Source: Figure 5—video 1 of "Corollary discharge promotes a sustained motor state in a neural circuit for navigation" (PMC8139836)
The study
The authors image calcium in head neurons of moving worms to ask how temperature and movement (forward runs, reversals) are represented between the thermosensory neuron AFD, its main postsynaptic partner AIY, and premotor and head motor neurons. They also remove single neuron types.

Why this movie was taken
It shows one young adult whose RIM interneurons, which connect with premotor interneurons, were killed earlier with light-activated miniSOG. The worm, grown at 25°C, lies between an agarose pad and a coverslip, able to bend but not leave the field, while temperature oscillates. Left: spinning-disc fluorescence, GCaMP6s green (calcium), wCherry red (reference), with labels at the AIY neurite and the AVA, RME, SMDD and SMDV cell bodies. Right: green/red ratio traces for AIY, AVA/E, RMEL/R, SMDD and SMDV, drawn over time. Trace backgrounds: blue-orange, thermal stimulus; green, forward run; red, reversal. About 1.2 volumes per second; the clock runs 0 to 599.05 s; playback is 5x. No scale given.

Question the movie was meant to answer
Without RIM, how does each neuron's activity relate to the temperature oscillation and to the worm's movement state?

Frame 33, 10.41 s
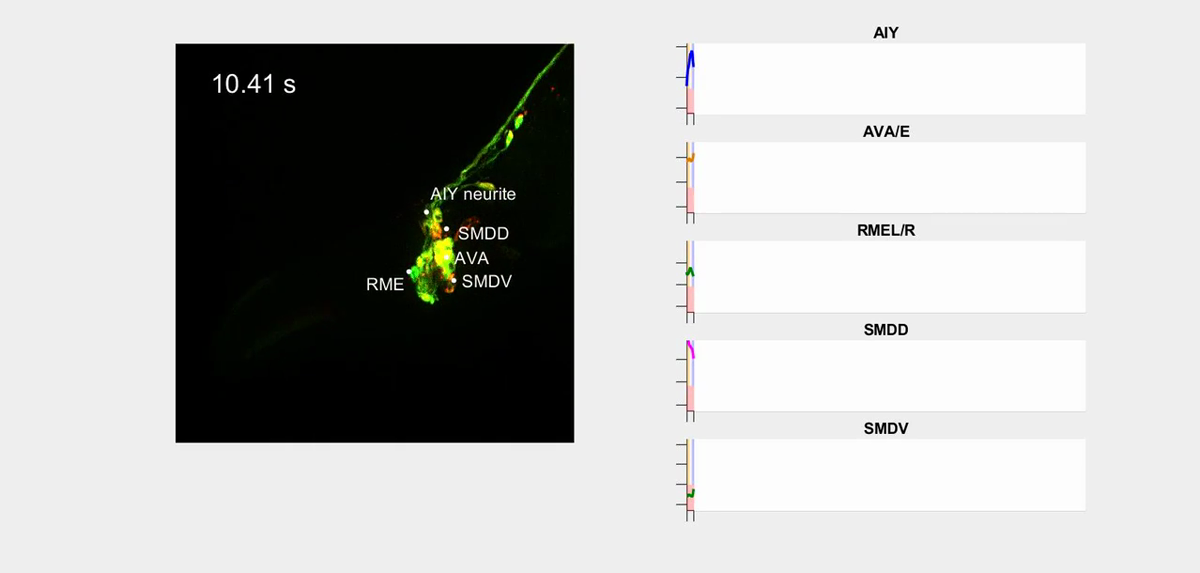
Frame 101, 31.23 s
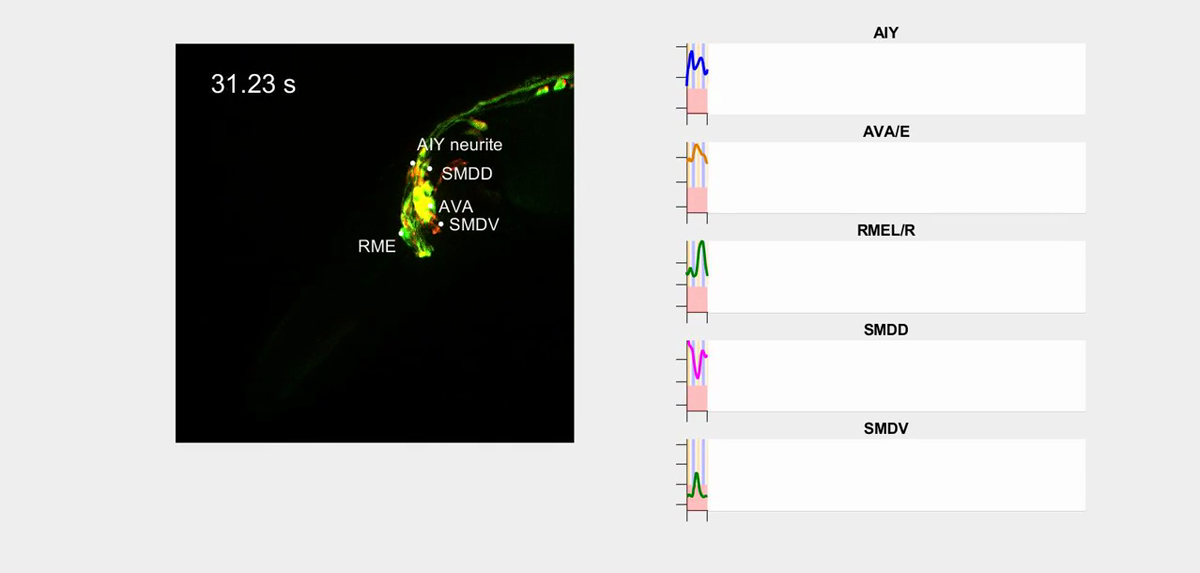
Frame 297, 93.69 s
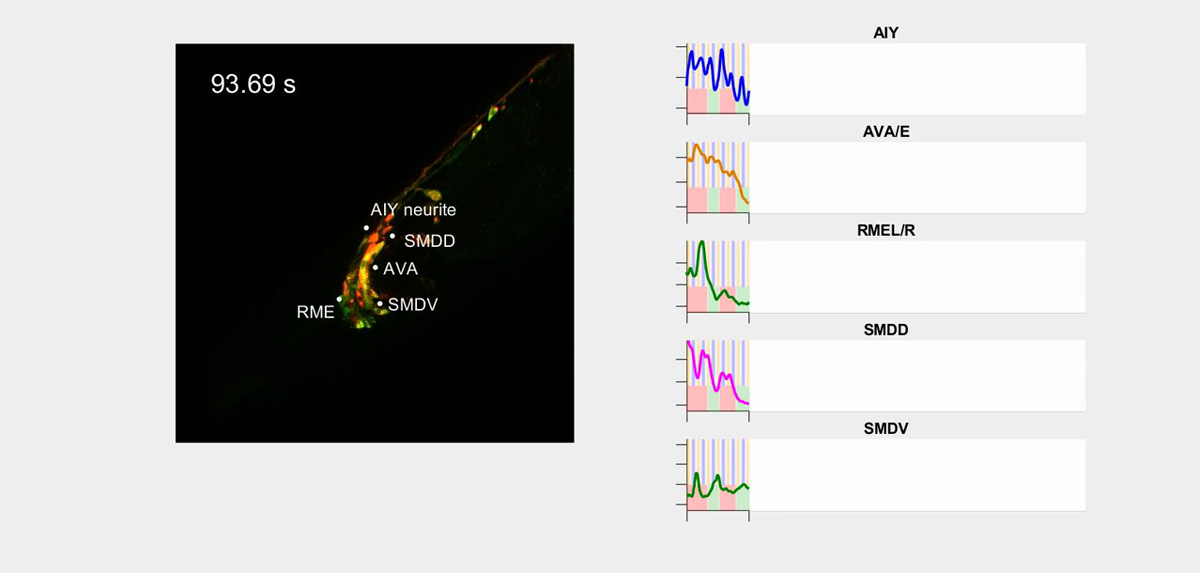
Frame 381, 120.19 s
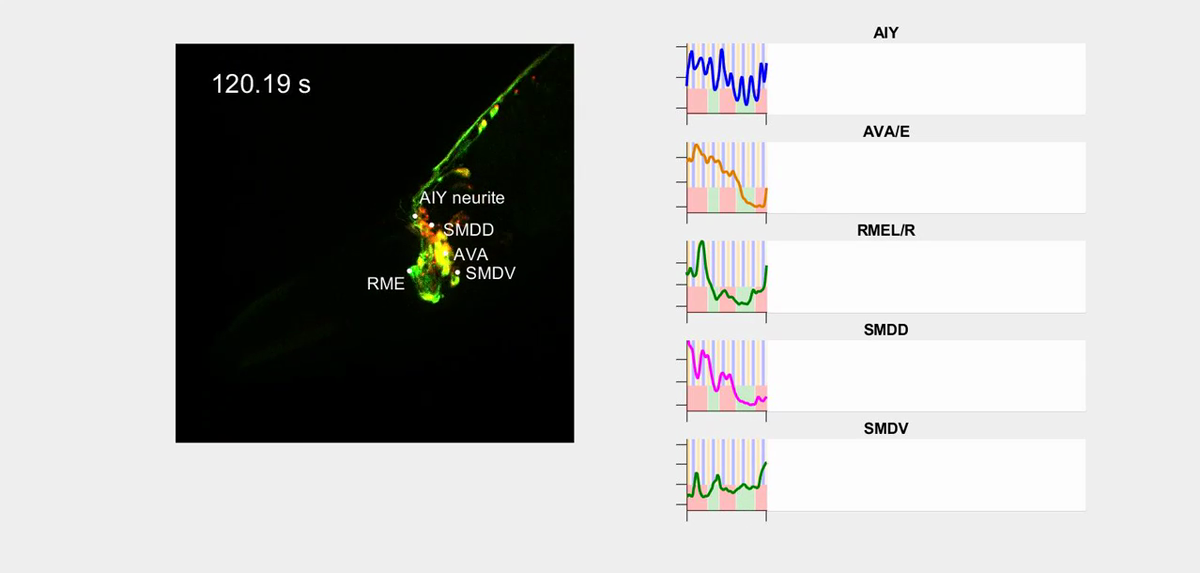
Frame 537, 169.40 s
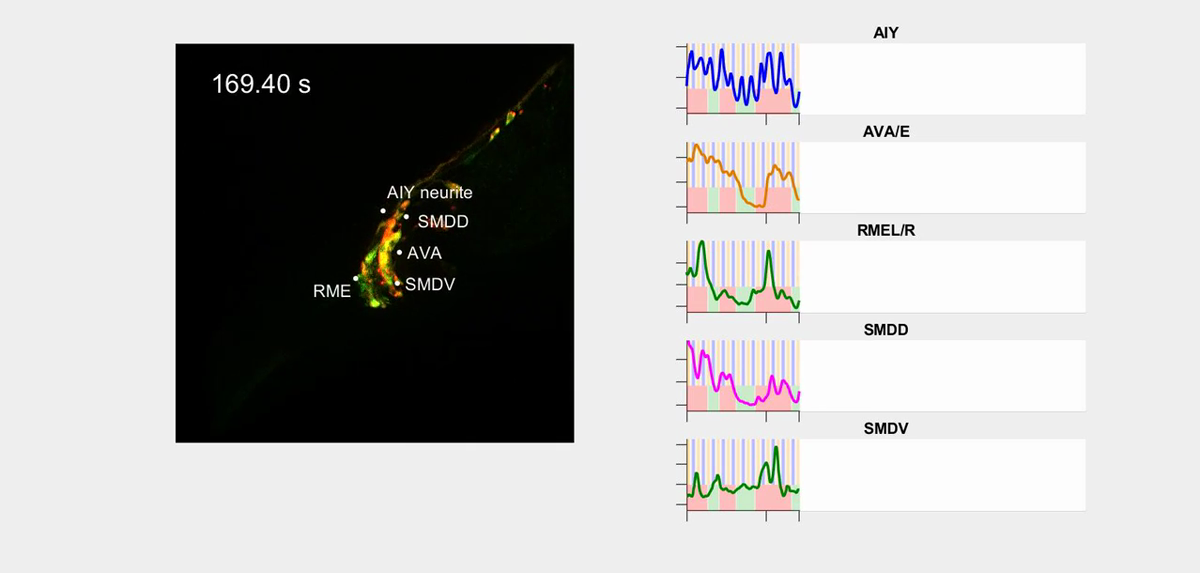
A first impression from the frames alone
A network-wide low-calcium episode spans a run-to-reversal switch, then ends with several neurons rising together. The notes treat the ~15 s AVA/E delay after 100 s as a lag of the reversal circuit. The frames suggest a broader event. At 86-102 s most of the ganglion and a cord strand are wCherry-dominated. AVA/E, RME and SMDD are all near their minima and AIY rides a low baseline, although AIY's thermal oscillation continues. Reversal shading begins near 100 s without ending this state. Near 115 s AVA/E, RME and SMDV then rise together. A shared low state that outlasts the behavioural switch would change the reading from slow AVA recruitment to a collective network state that sensory drive to AIY can pass through. A pause scored as reversal, a shared gain or neuropil effect, or a quiescence-like bout could also explain it. The last is a guess.

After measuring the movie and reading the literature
Broad dimming is a normal forward-run state
Much of the labelled head circuit really does dim during one forward run in a worm lacking RIM neurons, but wild-type worms show the same broad, AVA-following dimming in forward runs, and after the switch to reversing the cells recover one after another rather than together.

A worm without RIM neurons seems to go dim across its head circuit as it switches from running forward to reversing. Is this one collective low state, or a normal run followed by separate recoveries?

The first check against my own first reading came out for the finding. The dimming is broad: 79% of 34 image tiles over the ganglion are in their lowest 30% at 82-96 s, the deepest dip in the movie. AVA/E, RME and the trace labelled SMDD are near their floors. Red stays about level, so focus or lamp loss is unlikely.

The same test in wild-type worms removes most of the surprise. Both wild-type movies reach at least 70% of tiles low, up to 88% and 74%, in forward runs, and the tile signal follows AVA in all three movies (r = 0.67, 0.88, 0.70). Broad dimming is what this label shows when AVA is low. Tiles are not independent cells, since AVA's own light and neuropil spread over many of them.

The low state is also not complete and does not outlast the switch as a unit. SMDV stays mid-range. RME begins to rise at 96 s, SMDV at 108 s and AVA at 116 s. At 108-114 s half the tiles are low but a third are in their top 30%. Cord cells looked active, but they were not tracked by identity and mean cord green fell, so I give that little weight.

Nor is the worm at rest. Its head advances to about 100 s, pauses about 7 s and backs from about 108 s. Part of the apparent AVA delay is therefore a stop. About 8 s remain, the longest of 7 switches measured, and unexplained. Backing without premotor drive is known to be possible, but is untested here.

Against the ordinary reading: this dip is deeper than at the other 10 run ends, and the overlap of three traces is marginally beyond chance (p = 0.044 and 0.079, after the fact).

The source paper plots the trace in Figure 5A and reports weaker AVA bimodality without RIM; its supplement for this figure shows only AIY. The movie and figure swap the SMDD and SMDV titles, so dorsal-ventral claims should wait.

One lead remains. AVA and RME are strongly opposed in 2 of 2 wild-type movies but not in this 1 RIM-ablated worm. The opposition is known in intact worms. Correlating the deposited traces of all RIM-ablated worms would test whether RIM is needed for it.

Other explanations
1. Special collective low state that outlasts the switch: about 0.12. For: 79% of tiles low, deepest dip, marginal overlap p, AIY still oscillating. Against: same breadth in wild-type runs, SMDV mid-range, recovery split at 108-114 s; PC1 of tiles is 0.27 here against 0.52 and 0.30 in wild type, so no stronger common mode.
2. Pause scored as reversal: likely a part (about 0.6 that it explains some AVA lag). For: head still at 100-107 s. Against: AVA is still low at 108-115 s with the head moving back. Shading may follow body-wave phase (inference).
3. Quiescence-like bout: about 0.03. The worm travels through most of it; the pause lasts seconds.
4. Gain, focus, excitation or crosstalk: about 0.03. Red level; other regions brighten in the same frames.
5. Slow decline over the first 100 s: a contributor (about 0.3). AVA-SMDD r drops from 0.36 to 0.03 after 60 s.
6. GCaMP6s kinetics or smoothing: may add a second or two of lag (inference; not tested).
Tests that cannot be run: raw unsaturated channels, segmentation of every cell, RIS imaging, episode counts across all RIM-ablated worms.

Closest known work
Nearest: PMC8139836 (opened; source). Same trace plotted; AVA low in runs and less bimodal without RIM. Left over: the broad pixel dimming in runs, the AVA lag and the RME-AVA relation are not described there.
PMC8570696 (opened): AVA, AIB and RIM active in reversals; AVA silencing causes 'aberrant pauses - thwarted reversals'; RIM gap junctions proposed to hold AVA low in runs. Differs: RIM ablated here.
PMC13661047 (opened): AVA and RME anticorrelated in worms with RIM. Here r = +0.32 (+0.18 after 60 s).
PMC5780044 (opened): A-class motor neurons can drive backing without premotor interneurons, a possible reason for backing before AVA rises. Differs: AVA is present here.
PMC6834590 (opened): microfluidic-induced sleep with ganglion-wide downregulation in still worms. Differs: here the worm moves.
PMC6736843 (search result only, not opened): RIS as a locomotion-stop neuron; RIS is not imaged here.

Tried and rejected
First draft claimed the dimming was not widespread; the tile test showed that it is, and the claim was dropped. The wild-type tile control then showed that breadth is not special. Automatic panel finding failed on the second wild-type movie and was redone. ROI sampling beside label dots matched the plotted traces at r = 0.63-0.88, weakest for AIY and AVA. Cord tracking was sparse and is not relied on. Second wild-type tile run used 481 of 545 frames and 4 dots.

